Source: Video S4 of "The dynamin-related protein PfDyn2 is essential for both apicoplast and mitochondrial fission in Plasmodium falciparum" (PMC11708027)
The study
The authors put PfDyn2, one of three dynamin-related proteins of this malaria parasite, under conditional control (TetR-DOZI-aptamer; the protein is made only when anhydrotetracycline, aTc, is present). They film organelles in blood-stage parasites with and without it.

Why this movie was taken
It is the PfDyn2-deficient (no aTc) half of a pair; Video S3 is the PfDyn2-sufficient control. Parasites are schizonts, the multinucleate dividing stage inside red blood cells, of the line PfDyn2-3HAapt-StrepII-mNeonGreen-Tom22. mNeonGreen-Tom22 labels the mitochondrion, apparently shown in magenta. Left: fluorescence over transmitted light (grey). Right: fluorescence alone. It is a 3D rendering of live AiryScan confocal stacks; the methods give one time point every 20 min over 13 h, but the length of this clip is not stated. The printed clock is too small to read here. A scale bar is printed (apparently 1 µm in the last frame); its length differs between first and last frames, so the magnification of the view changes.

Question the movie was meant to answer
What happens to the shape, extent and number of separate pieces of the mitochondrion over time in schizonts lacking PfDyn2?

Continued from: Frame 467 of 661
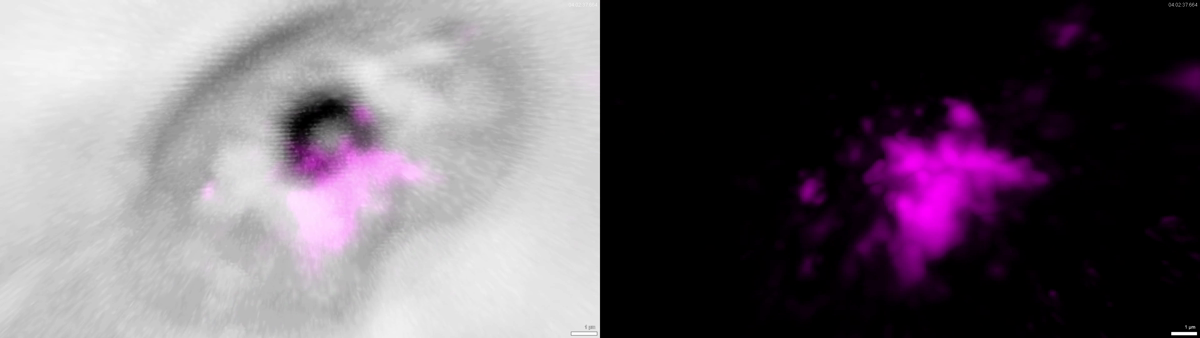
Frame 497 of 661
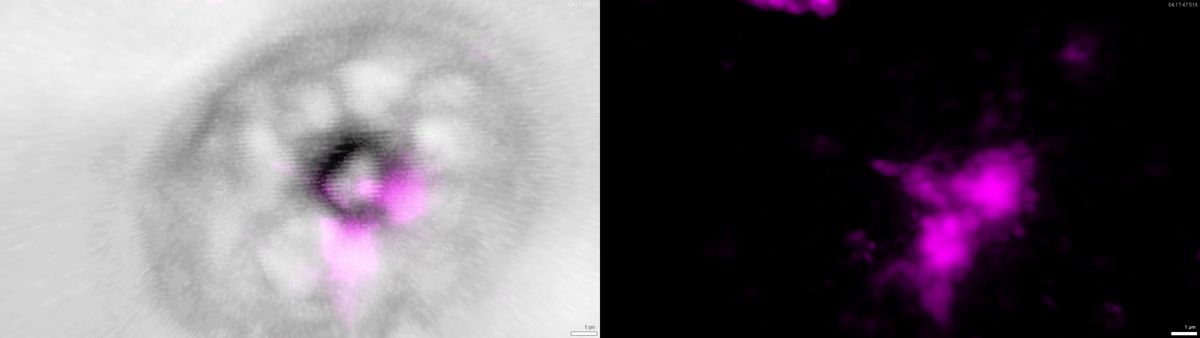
The mitochondrion gathers into two thick, bright lobes in a single recorded step after a hold, joined by a narrower waist beside the hemozoin. The short lobes merge into these masses and the tapered finger of the arm is gone, while a thin beaded process now reaches out on the opposite side and the lower lobe keeps its tail. Label continues through the waist, so this is another constriction without a proven cut.

The rest of the parasite now shows rounded, pale compartments arranged around the central hemozoin. They are probably nuclei or forming merozoites, suggesting that segmentation is approaching or under way, although a focus shift may have revealed them. Most mitochondrial label stays on one side of the hemozoin, not shared among those compartments. If segmentation has begun, this uneven distribution would fit failed partition with little PfDyn2.

The isolated body I called the strongest candidate fragment is no longer distinct; only faint specks remain nearby, so its case weakens.

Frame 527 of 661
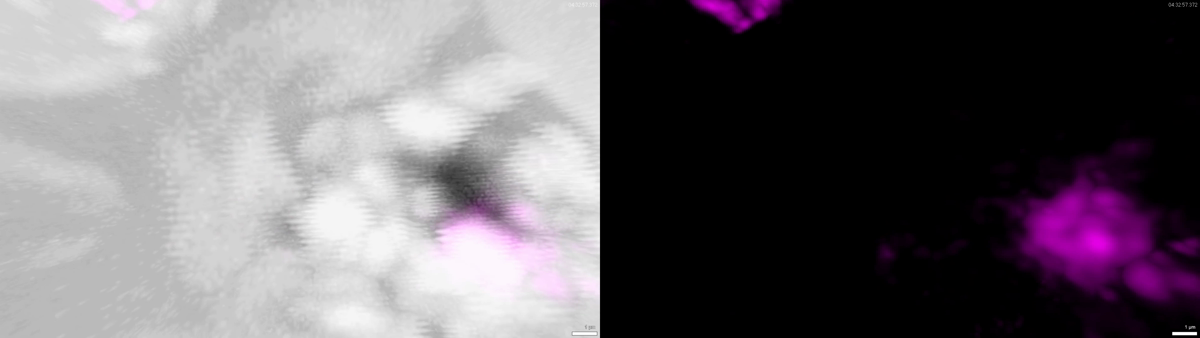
During a long hold the view turns, and the mitochondrion's two lobes remain joined through a labelled waist, with one lobe now overlying the hemozoin; their one-sided placement was therefore partly a matter of viewing angle. Then the parasite changes abruptly in a single recorded step. Its smooth outline is no longer evident, distinct rounded bodies crowd around the hemozoin, and the hemozoin shifts by about half a host-cell width while the neighbouring parasite stays nearly in place. The bodies are probably merozoites, late in segmentation or starting to leave the host cell, although a focus shift could also hide the outline.

The mitochondrion has meanwhile gathered from two waisted lobes into one broad, lumpy mass beside the hemozoin, with a smaller lobe close against its outer side. Most of the rounded bodies contain no visible label. If they are merozoites, this is the clearest sign so far that the mitochondrion was not shared out, as expected if PfDyn2 is needed for the final cut. The waist again left no lasting separation.

The smaller lobe is set off by a dim crease and could be a piece, and a very faint trail with a dim body lies on the opposite side. The mass sits at the field's edge, so some of the organelle may be out of view.

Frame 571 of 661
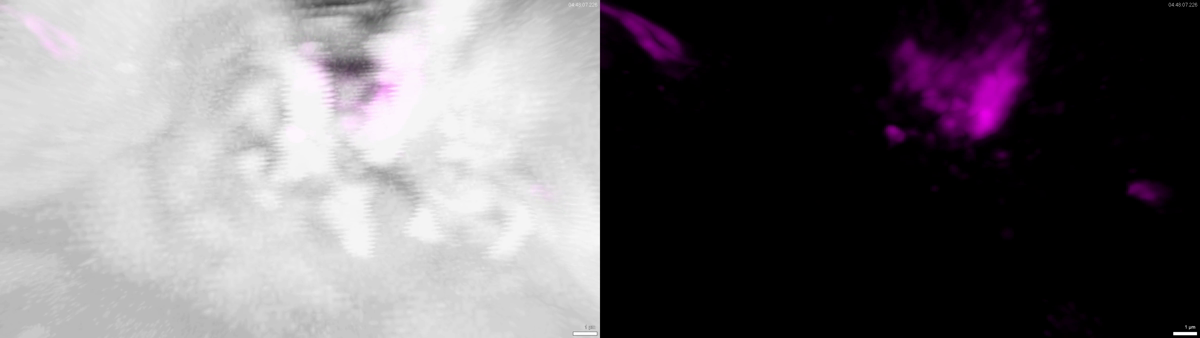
The rounded bodies, hemozoin and mitochondrion shift together by more than half a host-cell width in a single recorded step after a hold, while the neighbouring cell stays put. The cluster is therefore probably no longer held in an intact host cell, though it stays together. The rounded bodies also look more irregular and some lie farther from the hemozoin; merozoites loosening after rupture or a breaking-up, abnormal schizont would look similar.

Before the step, the turning view brings in the part previously cut off: a compact cluster of lobes, with a smaller lobed group across a narrow dim gap and several small bodies beyond it. Afterwards, the main mass is broader, with one thick bright side and a beaded, dimmer side. A small, distinct body at its edge, over one of the rounded bodies, has no visible bridge and is the best candidate fragment here, although it could be a branch tip on a fine tubule. Another small body much farther out was already present before the step and did not move with the parasite, so it probably belongs to another cell.

Some fragmentation may therefore occur with little PfDyn2, by residual protein, another mechanism or mechanical tearing. The rounded bodies nevertheless mostly lack visible label, strengthening the case for failed partition into daughter-sized pieces.

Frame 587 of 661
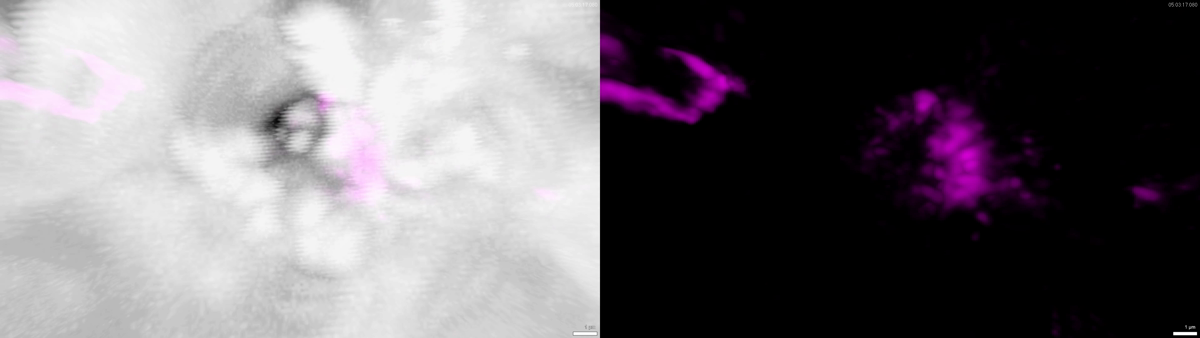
The mitochondrion changes from a broad mass with one thick, bright side into an elongated cluster of short, closely packed lobes beside the hemozoin, again in a single recorded step after a hold. Dimmer beads and stubs surround it, and a rounded lobe caps one end. This could be late constriction, crowded branches or a degenerating organelle, and since the hemozoin ring is also sharper, a focus shift may exaggerate the lobing. Most label still lies in one cluster, while most of the rounded bodies remain unlabelled, which continues to favour failed partition.

Those bodies sit close around the hemozoin, so the probable merozoites have not dispersed half an hour after the parasite's outline was lost. They may still be attached to a residual body, although displacement or focus may explain part of their earlier, looser look. The distant small body stays put while the main mass shifts again, as expected of another cell. The neighbouring parasite shows a long, looped mitochondrion, so label loss across the field cannot explain the unlabelled bodies.

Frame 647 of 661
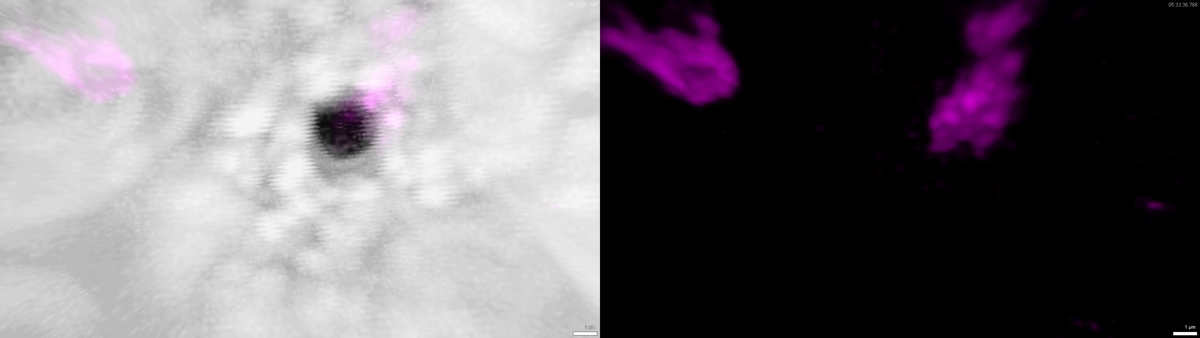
The mitochondrion ends up as one thick, elongated mass beside the hemozoin, after two abrupt steps separated by a hold. First, the cluster of short lobes rounds up into a compact mass with a dim tail and a small side body across a narrow gap. Then it becomes a lumpy column running outward from the hemozoin, with a waist but label continuing through it. The side body and outlying beads are no longer distinct; they may have been drawn in, dimmed or left the imaged depth.

The hemozoin now looks dense and round, and many small bodies, probably merozoites, still cluster around it an hour after the outline was lost, mostly without visible label. This looks as though the undivided mitochondrion is staying with the hemozoin, perhaps in the residual body left after segmentation. In normal segmented schizonts the residual body holds at most about 12% of the mitochondrial label [PMC10727503], so most of it lying here would fit failed fission with little PfDyn2, although unresolved pieces could be packed within the mass.

The distant small body dims but hardly moves while the mass shifts, so it probably belongs to another cell.

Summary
The schizont has one branched mitochondrion, outlined by mNeonGreen-Tom22, that must be divided among its daughters. The clock runs to 5 h 34 min in 22 steps of about 15 min, not 20. The scale bar shrinks early without the organelle shrinking to match, so sizes are not given here.

At the start, thick lobes and thin tubules surround the hemozoin. Over about 4 h the organelle extends, narrows, withdraws and regathers. A large body seems detached at about 1.5 h (frame 167) but is linked again one step later, by about 1 h 45 min. By 2.5 h (frame 315) core and arm form a thick bar, later only shallowly waisted. At about 4 h (frame 467) short lobes spread from a bright centre, then gather again.

From about 4.5 h the parasite's outline is lost and rounded bodies, probably merozoites, crowd the hemozoin; the cluster then moves as a unit but is still together an hour later. At about 5.5 h (frame 647) most label is one lumpy column beside the hemozoin. Tubule remodelling and probably segmentation therefore proceed with little PfDyn2, apparently without the final division.

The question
Largely answered, for one cell. The mitochondrion changes from branched network to bar, lobed mass and final column. Its projected area falls by more than half after the first hour, although dimming and cropping contribute. At most times one connected mass holds about 85–100% of the label above 30% of peak brightness, with a few small candidate pieces; the exception is frame 167, where arm and outlying body stand apart and it holds about two-thirds. Most candidates rejoin or vanish (frames 227, 347, 407).

In Video S3, with PfDyn2, the mitochondrion resolves into many rod-like pieces spread around the hemozoin by about 2.5–3 h of that clip, still inside an intact host cell; the largest connected piece then holds about 25–50% of the label by the same measure. The pieces scatter when the parasites break up. Here, frames 527 to 647 show most probable merozoites without visible label while the mass stays by the hemozoin. The contrast supports failed fission without PfDyn2, but the clips start at unknown stages and exact counts are limited by unresolved tubules, focus and sampling.

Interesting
1. Necks and beads form and refill (frames 107, 167–227). Early constriction may need little PfDyn2, which might act mainly at the final cut. Spontaneous mitochondrial fission and fusion had not been reported in these parasites [PMC8406264], so the gap at frame 167 is more likely a thin tubule than a cut that healed. Low to moderate confidence, since residual protein or overlap could explain the necks. Test with faster imaging, a matrix marker with photobleaching, and electron tomography of necks.

2. Probable merozoites form although the mitochondrion seems undivided (frames 527–647), and stay clustered for an hour. Segmentation may lack a checkpoint for mitochondrial division, and a shared mitochondrion might tether daughters to the residual body. In Video S6, also PfDyn2-deficient, the PfCINCH rings contract to spots that stay clustered around mitochondrial label, while in control Video S5 they end up scattered. Normally the residual body holds at most about 12% of mitochondrial label [PMC10727503]. Moderate confidence in failed partition, low in tethering; abnormal breakdown could look similar. Test with plasma-membrane and nuclear markers, and counts of mitochondria per merozoite.

3. Before segmentation, most membrane appears on one side of the hemozoin (frames 315, 467), but the turning view after frame 497 shows label over it, so this may be partly projection. PfDyn2 loss might still disturb distribution. Low confidence. Test by measuring distances from mitochondrion to nuclei and centriolar plaques in staged parasites, with and without aTc.

